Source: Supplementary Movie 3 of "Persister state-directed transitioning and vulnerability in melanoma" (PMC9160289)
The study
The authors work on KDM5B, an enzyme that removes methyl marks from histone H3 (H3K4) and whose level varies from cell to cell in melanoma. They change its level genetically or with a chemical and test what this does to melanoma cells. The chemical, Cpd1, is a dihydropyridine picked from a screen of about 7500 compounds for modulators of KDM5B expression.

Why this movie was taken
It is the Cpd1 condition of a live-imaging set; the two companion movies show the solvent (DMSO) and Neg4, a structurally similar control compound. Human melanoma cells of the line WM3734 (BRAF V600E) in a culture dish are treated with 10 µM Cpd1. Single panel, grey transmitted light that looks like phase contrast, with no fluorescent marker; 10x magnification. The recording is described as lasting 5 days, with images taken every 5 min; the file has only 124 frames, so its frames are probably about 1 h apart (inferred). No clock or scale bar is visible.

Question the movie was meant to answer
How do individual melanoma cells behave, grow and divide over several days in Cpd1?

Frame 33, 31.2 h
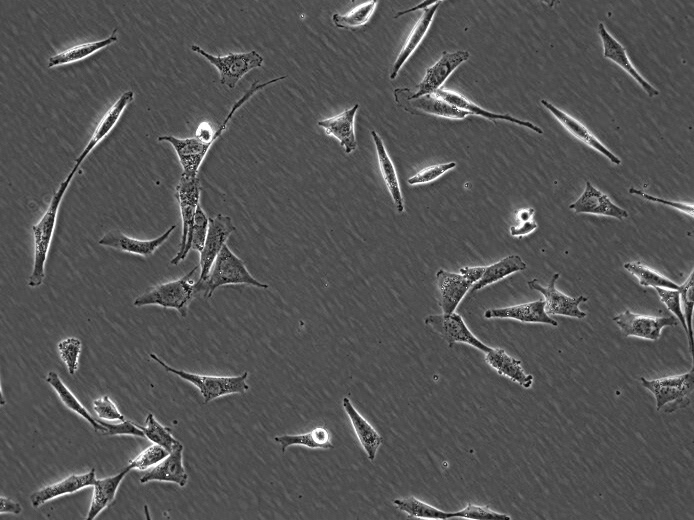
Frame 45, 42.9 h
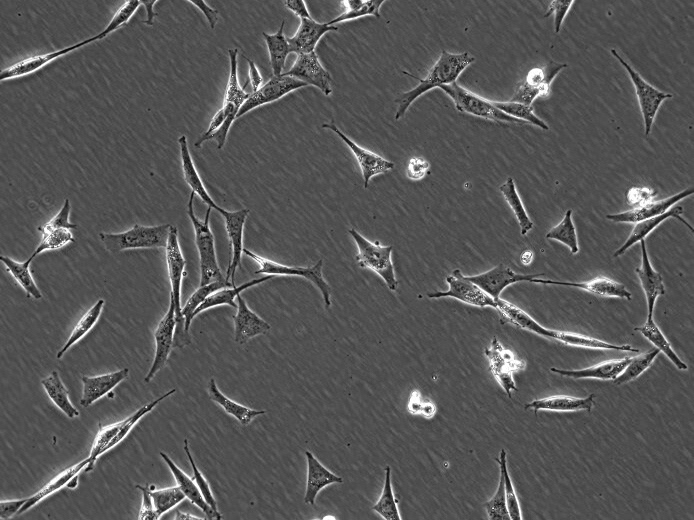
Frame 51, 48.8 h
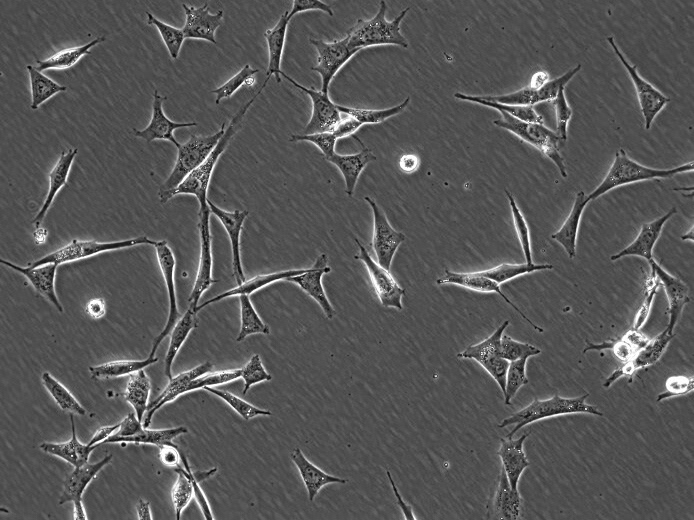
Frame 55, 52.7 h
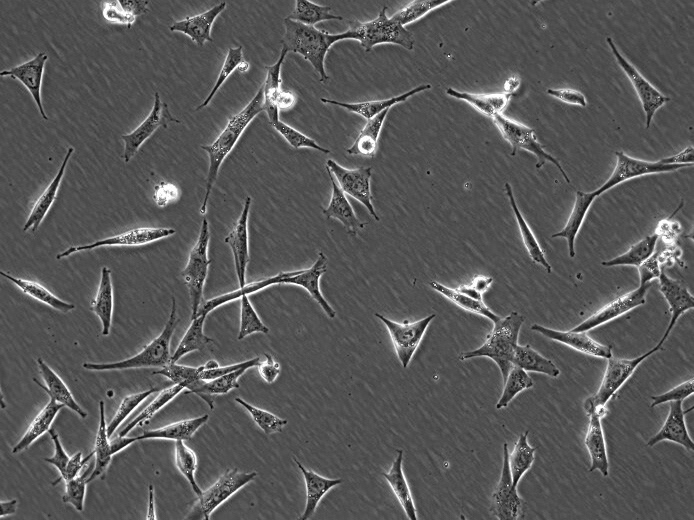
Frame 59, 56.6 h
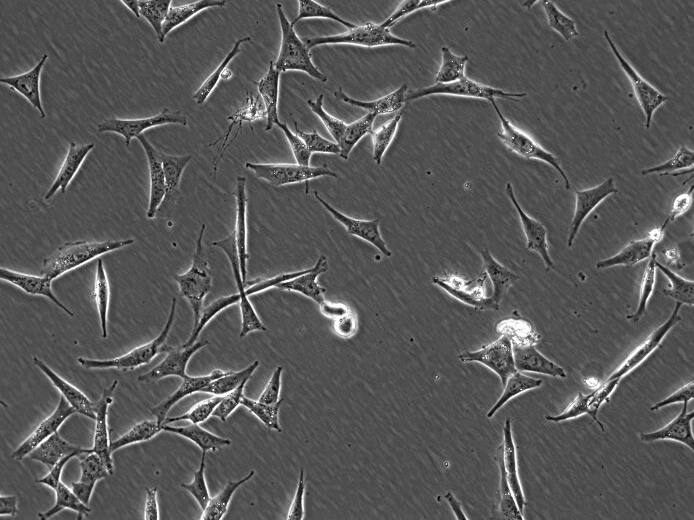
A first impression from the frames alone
One nearly stationary cell stays undivided for about 40 h or more, then divides quickly and normally. A spindle-to-triangular cell can be followed at almost the same isolated spot in every sheet from about 20.5 h to 61.5 h. The notes describe only its end: it flattens at 62.4 h, rounds at 64.4 h, is a doublet at 65.4 h and respreads as two cells by 67.3 h. Its interphase therefore lasts at least about 40 h, much longer than the bursts of division around it suggest for other cells, yet mitosis takes only a few hours. This is direct evidence for a long but reversible interphase, as expected of a slow-cycling state rather than permanent arrest. It also warns that the undivided flat lower-right cell need not be arrested. Identity rests on place, shape and isolation in sampled frames. A link to KDM5B or Cpd1 is inference.

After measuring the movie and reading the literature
A melanoma cell waits two days, then divides
One drug-treated melanoma cell stayed undivided for about two days and then divided into two, but a cell in a control movie without the drug waited about as long, so the wait alone does not reveal a special drug-induced state.

What could not be tested comes first. Whether this cell is unusual needs birth-to-mitosis times for many WM3734 cells in each condition. These movies, at about 1 h per frame with touching cells, do not give them. KDM5B level and cell-cycle phase are invisible. One cell supports the observation.

The cell is real. In every frame from 18 to 67 an isolated spindle near the upper right remains single, about 48 h, and then rounds, becomes a doublet and respreads as two cells. Two risky moments were checked. At frame 34 it contracts, but a single cell follows. At frames 40-41 a neighbour rounds and divides, while our cell slides into its own forked tail; a swap is unlikely. It probably arose from a doublet at frame 10, which would make the interphase about 55 h, but that birth is inferred.

The same sequence occurs without Cpd1. In Neg4, one cell born at frames 5-6 divides only at frames 54-57, about 47-48 h later, while its sister divides at frame 38. In DMSO, one sister divides after about 31-32 h and the other is undivided for at least 43 h; its later division was not identified. So 1 of 2 control movies repeats the full wait-then-divide sequence and 2 of 2 contain a wait above 40 h. I chose isolated cells, so these are examples, not frequencies. A second Cpd1 spindle stays undivided for about 39 h in sampled frames.

Evidence on how unusual the wait is conflicts. The paper's FUCCI plots give a mean Cpd1 cycle near 52 h (by eye), but in WM164. In WM3734 its cell counts imply doubling in about 41 h, which makes 48-55 h longer than the mean in this line. I therefore call the wait long but within a broad spread, not average. Nor can the mitosis be called quick or slow: it took about 3 h, against 2, 2 and 3 h in three control divisions.

What stands is narrow: one Cpd1-treated cell undivided for about two days still divided, so a long wait is not proof of arrest. It does not show a slow-cycling state, and says nothing certain about other flat cells in the field. The source paper already describes the state as slow-cycling and reversible, reports a 43.8% longer cycle and plots the long tails. PMC7979728 shows melanoma cells that pause in a BRAF inhibitor and later divide. Only the individual example is new.

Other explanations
1. Reversible KDM5B-high slow-cycling (persister) state, about 15%. For: wait above the line's mean, then a division; the paper says Cpd1 raises KDM5B. Against: 1 Neg4 cell did the same; no KDM5B or phase marker, so it cannot be tested here. 2. Identity swap or missed division at frames 34-35 or 40-41, about 5%. For: 1 h spacing and 27-38 px steps. Against: no extra cell at 35; forked tail and cell count conserved at 40-41. 3. Polyploid or damaged G2-delayed cell, about 5%. For: phase is unknown. Against: it yields two spread daughters and no multipolar figure is seen. Splice, drift and duplicated frames are excluded by checks.

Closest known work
PMC9160289 (source, passages and figures opened): same drug and movies, long cell-cycle phases plotted per cell; differs in that the phase durations are from WM164 and this WM3734 cell is not traced. PMC7979728 (opened, passages): thousands of melanoma cells tracked in dabrafenib, some becoming quiescent and later dividing; same pattern of long wait then division, but another drug, other lines and a CDK2 sensor. Left as new: only the individual example in WM3734, which is not a new kind of finding. Roesch 2010 appears only in the reference list of PMC7979728 and was not opened.

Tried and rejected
Rejected: splice, drift and duplicates; hidden division at frame 34; swap at 40-41. A cell rounding at frames 94-95 looked like a fast-dividing daughter but entered from below at 91-93. The two daughters were followed only loosely: the later round cell at 116-117 near them cannot be assigned with confidence and is no longer used as evidence. A Cpd1 cell at top left is seen at frames 54-70 only, too short to time. Bright-object counts were discarded as a mitosis measure because debris and halos dominate late frames. Withdrawn from my first draft: that the wait is close to the average Cpd1 cycle (WM3734 counts in Fig 3c speak against it) and that this mitosis is slower than controls (1 of 3 control divisions equally slow).

